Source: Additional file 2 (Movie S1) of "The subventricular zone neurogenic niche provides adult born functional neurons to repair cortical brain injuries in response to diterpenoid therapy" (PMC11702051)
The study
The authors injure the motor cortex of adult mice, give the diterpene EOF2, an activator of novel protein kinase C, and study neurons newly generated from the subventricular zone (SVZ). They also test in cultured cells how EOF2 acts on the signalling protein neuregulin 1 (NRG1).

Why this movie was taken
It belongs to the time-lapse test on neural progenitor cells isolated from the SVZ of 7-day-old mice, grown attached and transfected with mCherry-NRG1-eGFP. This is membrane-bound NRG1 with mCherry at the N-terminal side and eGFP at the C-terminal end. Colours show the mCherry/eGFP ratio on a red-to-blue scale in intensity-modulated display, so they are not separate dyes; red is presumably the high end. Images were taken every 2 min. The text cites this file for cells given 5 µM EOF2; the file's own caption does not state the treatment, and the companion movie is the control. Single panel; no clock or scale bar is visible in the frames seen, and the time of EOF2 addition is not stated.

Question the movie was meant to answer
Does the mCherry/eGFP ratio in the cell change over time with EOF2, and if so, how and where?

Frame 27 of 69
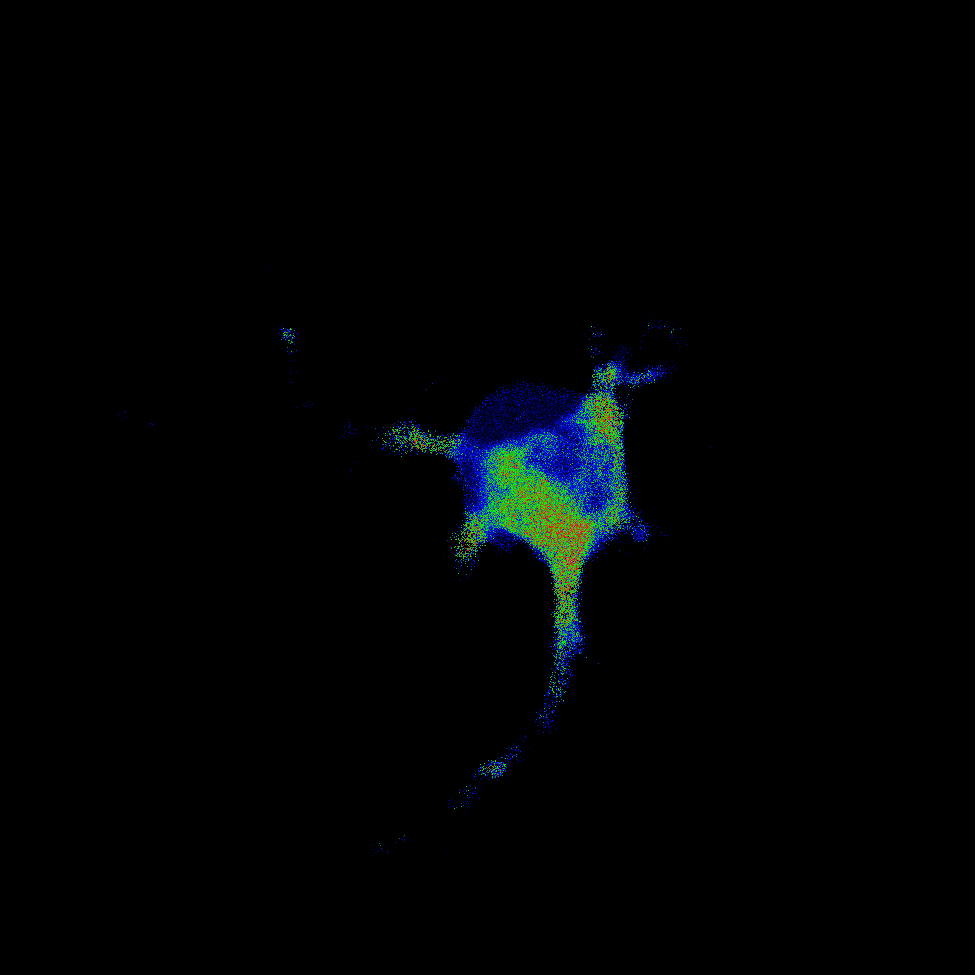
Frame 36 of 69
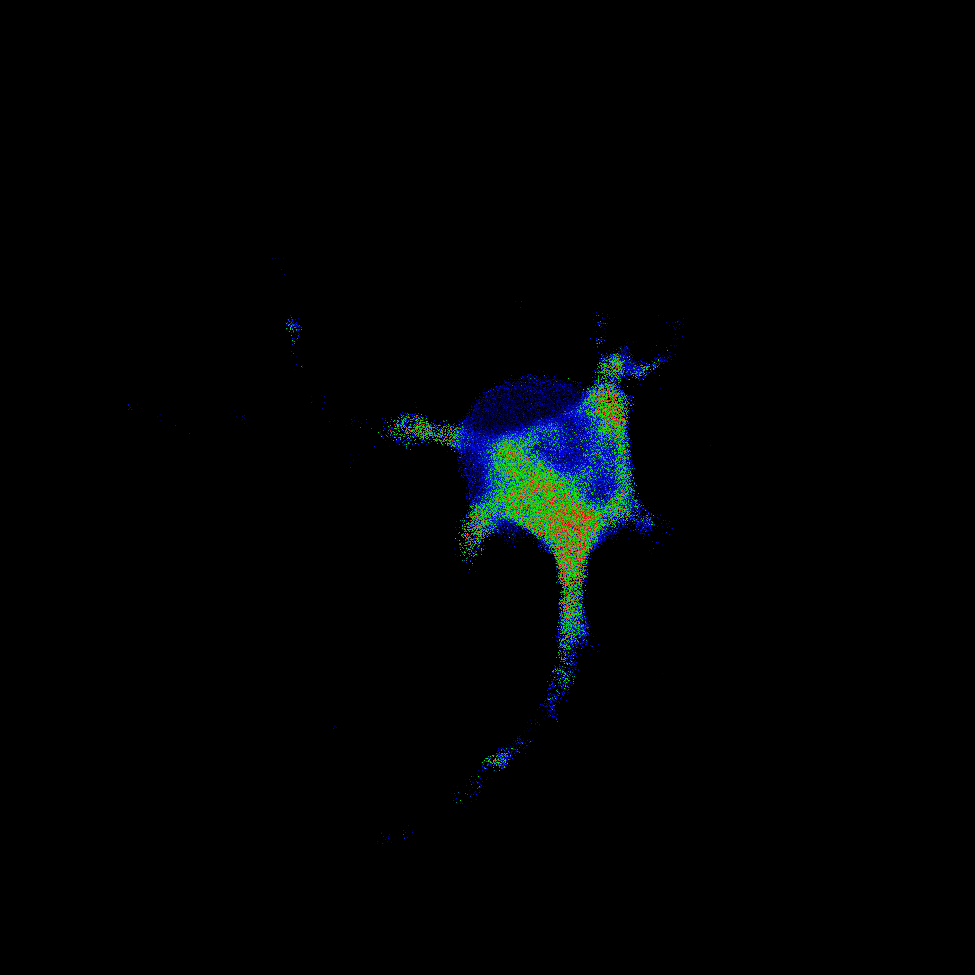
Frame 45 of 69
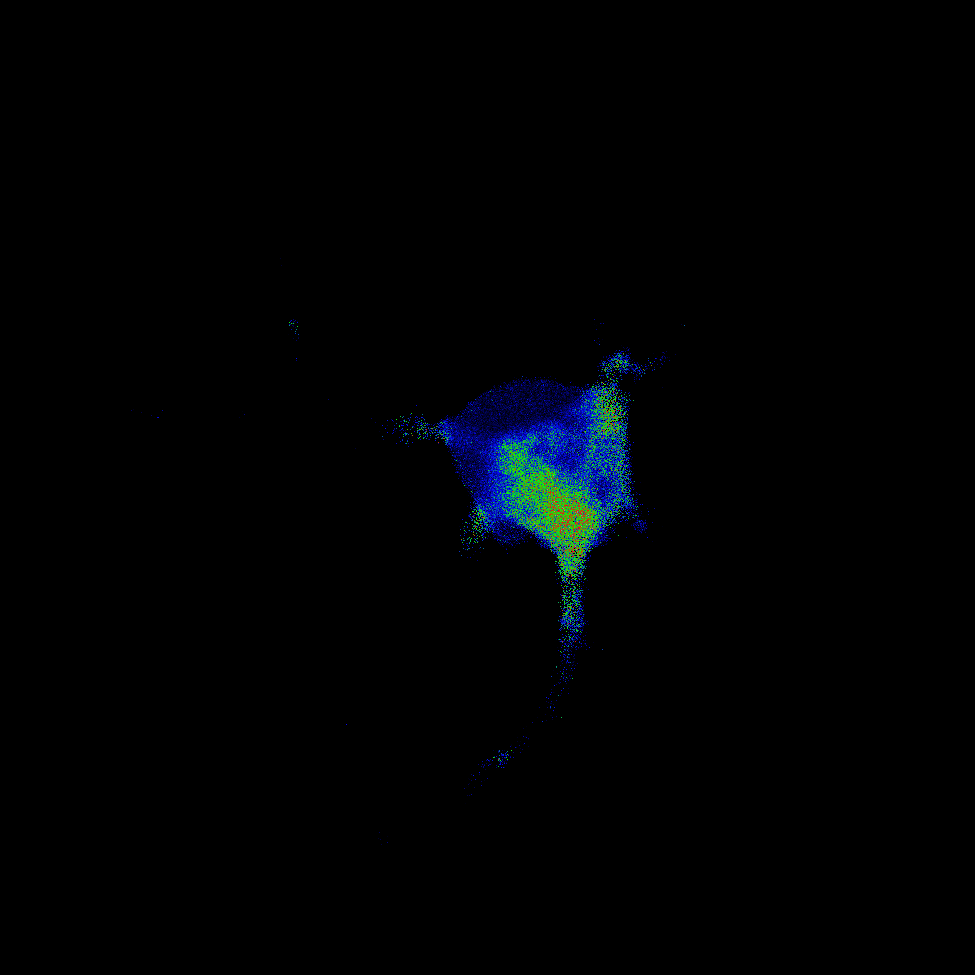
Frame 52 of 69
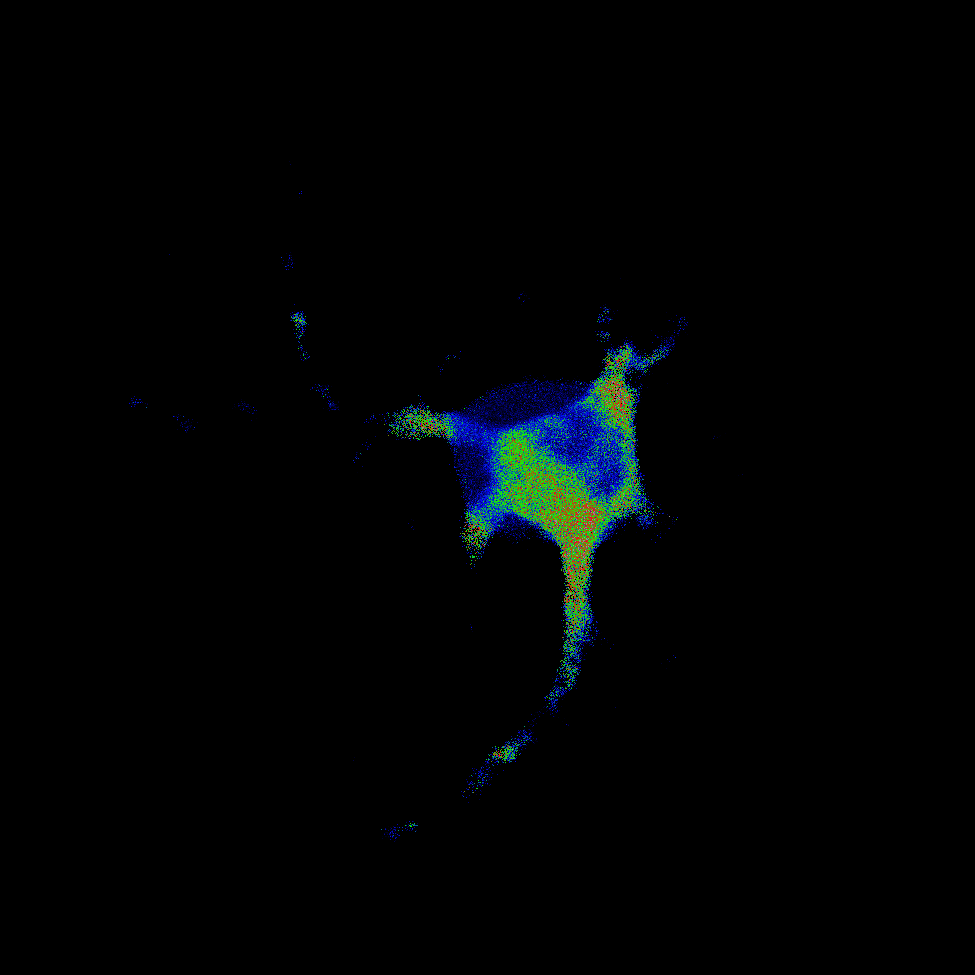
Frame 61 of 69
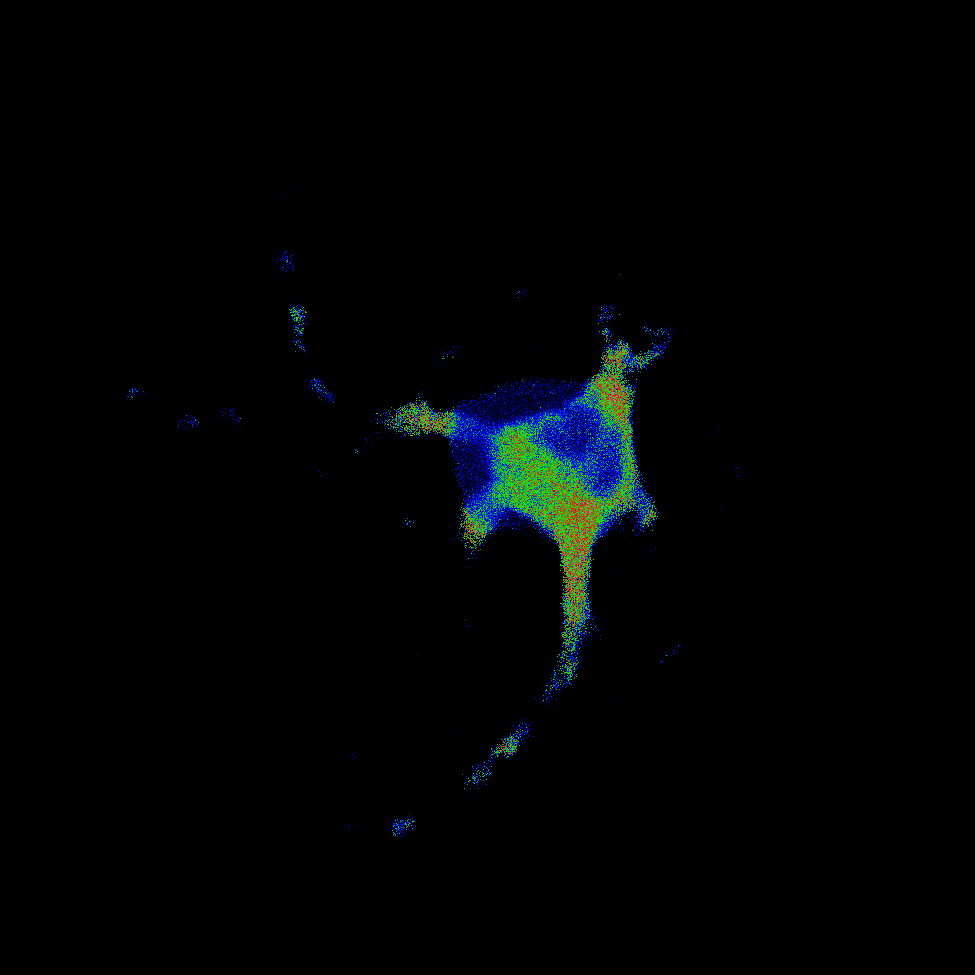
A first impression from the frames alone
Low-ratio necks develop at two process bases, leaving high-ratio islands at their distal ends. Seen: in good early frames (8, 14) the somatic high-ratio band runs unbroken into both short processes. From about frame 20, and clearly at 43, 51, 53, 59, 61 and 69, the proximal stretch of each reads low while the more distal part still reads high. The base of the long process stays high throughout. The notes compare whole processes and do not describe this. A focus change that dims a neck should also dim the thinner distal part, and these necks are present in the well-focused frames, so focus alone is a weak explanation. Inference: this is a local, lasting fall of the kind the experiment looks for. It could mean ectodomain loss at the bases, secretory organelles withdrawing from the bases while some precursor stays stranded distally, or the base flattening as the veil spreads, which would lower a signal-weighted ratio. The last is perhaps the likeliest, because the necks border the veil.

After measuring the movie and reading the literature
Green-rich veil probably lowers ratio at process bases
In one treated cell, the bases of two of its five processes do turn "low-ratio", but their pixels become less noisy rather than more, which points to green signal being added by a spreading green-rich part of the cell more than to local release of neuregulin.

The decisive test, raw red and green intensity along each process, cannot be run: the movie shows only their ratio. What follows rests on one EOF2 cell with five processes, and one control cell.

Two of the five bases turn low-ratio while their outer parts stay high. Each pixel lies on one colour path with a bar from 0.1 to 3.3, so ratios can be read back. The left base drops from about 1.4-1.7 to 0.6-0.7 between frames 15 and 24. The lower-left base drops later, from about 1.9-2.1 early to 1.0 by frames 57-67. The long base stays at about 2.0. The left base had a shallow dip from the start.

Why? Loss of red alone should make the ratio noisier, and thinning should leave more blank pixels. In both necks the spatial noise fell instead: 0.39 to 0.31 on the left, where blanks went from 19% to none, and 0.32 to 0.29 at the lower left. Frame-to-frame noise fell clearly on the left and slightly at the lower left, though not clearly in a second box there. Count simulations give this direction when green-rich material is added, not when red is shed. The paper's two-colour image of this cell shows such material at time zero: a dome and left margin bright in eGFP and nearly free of mCherry.

Several results limit this. Adding veil light alone would require more green than estimated (4.5-fold against 2.8-fold on the left) and would lower the noise further than seen, so some loss of red may also occur. The fold estimates partly follow from the ratio itself. Blank pixels track estimated green only slightly better than estimated red. A control patch that seemed to show the reverse change is weak: its ratio had already risen by frame 2, while its flank and the display range also shifted.

Added green from a spreading veil is therefore the most likely main cause, at about 65%. Shedding, alone or mixed in, remains possible. Whether the veil lies above, below or within the bases, what its green signal is, and whether EOF2 matters are untested.

The paper treats the whole-cell fall as NRG1 release and does not comment on the blue corners visible in Fig. 10F. The nearest opened work, the N-CISSOR sensor, saw rapid inhibitor-blocked loss in protrusions, a different pattern. What remains is a caution: a local ratio fall in this cell should not be read as release without both channels.

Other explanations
1. Ectodomain shedding at the bases, alone or mixed with added green (about 17%, mostly as a mixture). For: simple addition leaves part of the fall unexplained; sheddable sensor, local loss known. Against, as sole cause: noise should rise, and it falls; distal parts stay high.
2. Focus or slow tilt bringing the green dome into the plane over the bases (about 8%). For: dim frames lower R in long base (1.87 to 1.41) and left neck (0.49 to 0.34). Against: long base and nucleus hold in good frames. Not separable from the best explanation without z-stacks.
3. Secretory organelles withdraw from the bases (about 5%). Predicts less mCherry and more noise. Against: noise falls. Withdrawal while green cytoplasm enters would look like the best explanation.
4. Base flattens or thins (about 3%). Predicts more blanks and noise; the reverse is seen.
5. Drift or registration (about 2%). About 40 px drift, but ridge profiles that do not rely on a fixed band agree.
6. Display artefact: no repeated frames, few saturated pixels in the main movie. The control does have range jumps, which limits it as a comparison.

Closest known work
NEAREST, opened: PMC4929465 (passages), N-CISSOR, NRG1 with mCherry outside and GFP inside. PMA lowers mCherry/GFP in HEK293T cells, often fastest in protrusions, blocked by GM6001; zebrafish motor axons are lower than somas. Same: sensor design and local ratio fall. Differs: here distal parts stay high while two bases fall, with less pixel noise, and no inhibitor was used.
PMC7176668 (passages): same group, EOF2 and mCherry-NRG1-eGFP in HEK293T, whole-cell ratio falls, medium mCherry and PKC inhibitors; no neck pattern in the passages read.
PMC10687845 (opened): no matching passage.
PMC10329692, PMC4024314 (search openings only): live membrane blebbing in neural cells.
LEFT AS NEW: only the description of two low-ratio necks beside a green-rich veil in one cell, and the caution for reading ratios; not found in searches 23-26, 30, 31.

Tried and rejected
Control mirror case: withdrawn as support after frame-by-frame reading and flank comparison. eGFP fold estimates: kept only as inference because R enters the formula; replaced as main evidence by CV and frame-to-frame noise, tested against count simulations. Frame-to-frame noise in the box nearest the late lower-left neck did not change clearly (0.382 to 0.363). Simulated spatial CV with a threshold on mCherry can fall under shedding, but only with about 91% blanks, which is not seen. Fixed-band boxes under-read the early left base because it is angled, hence ridge profiles. Whole-cell mean did not fall smoothly (1.16, 1.04, 1.02, 1.09, 0.94), so not used. The Fig. 10F overlay could not be loaded as pixels and was judged by eye.

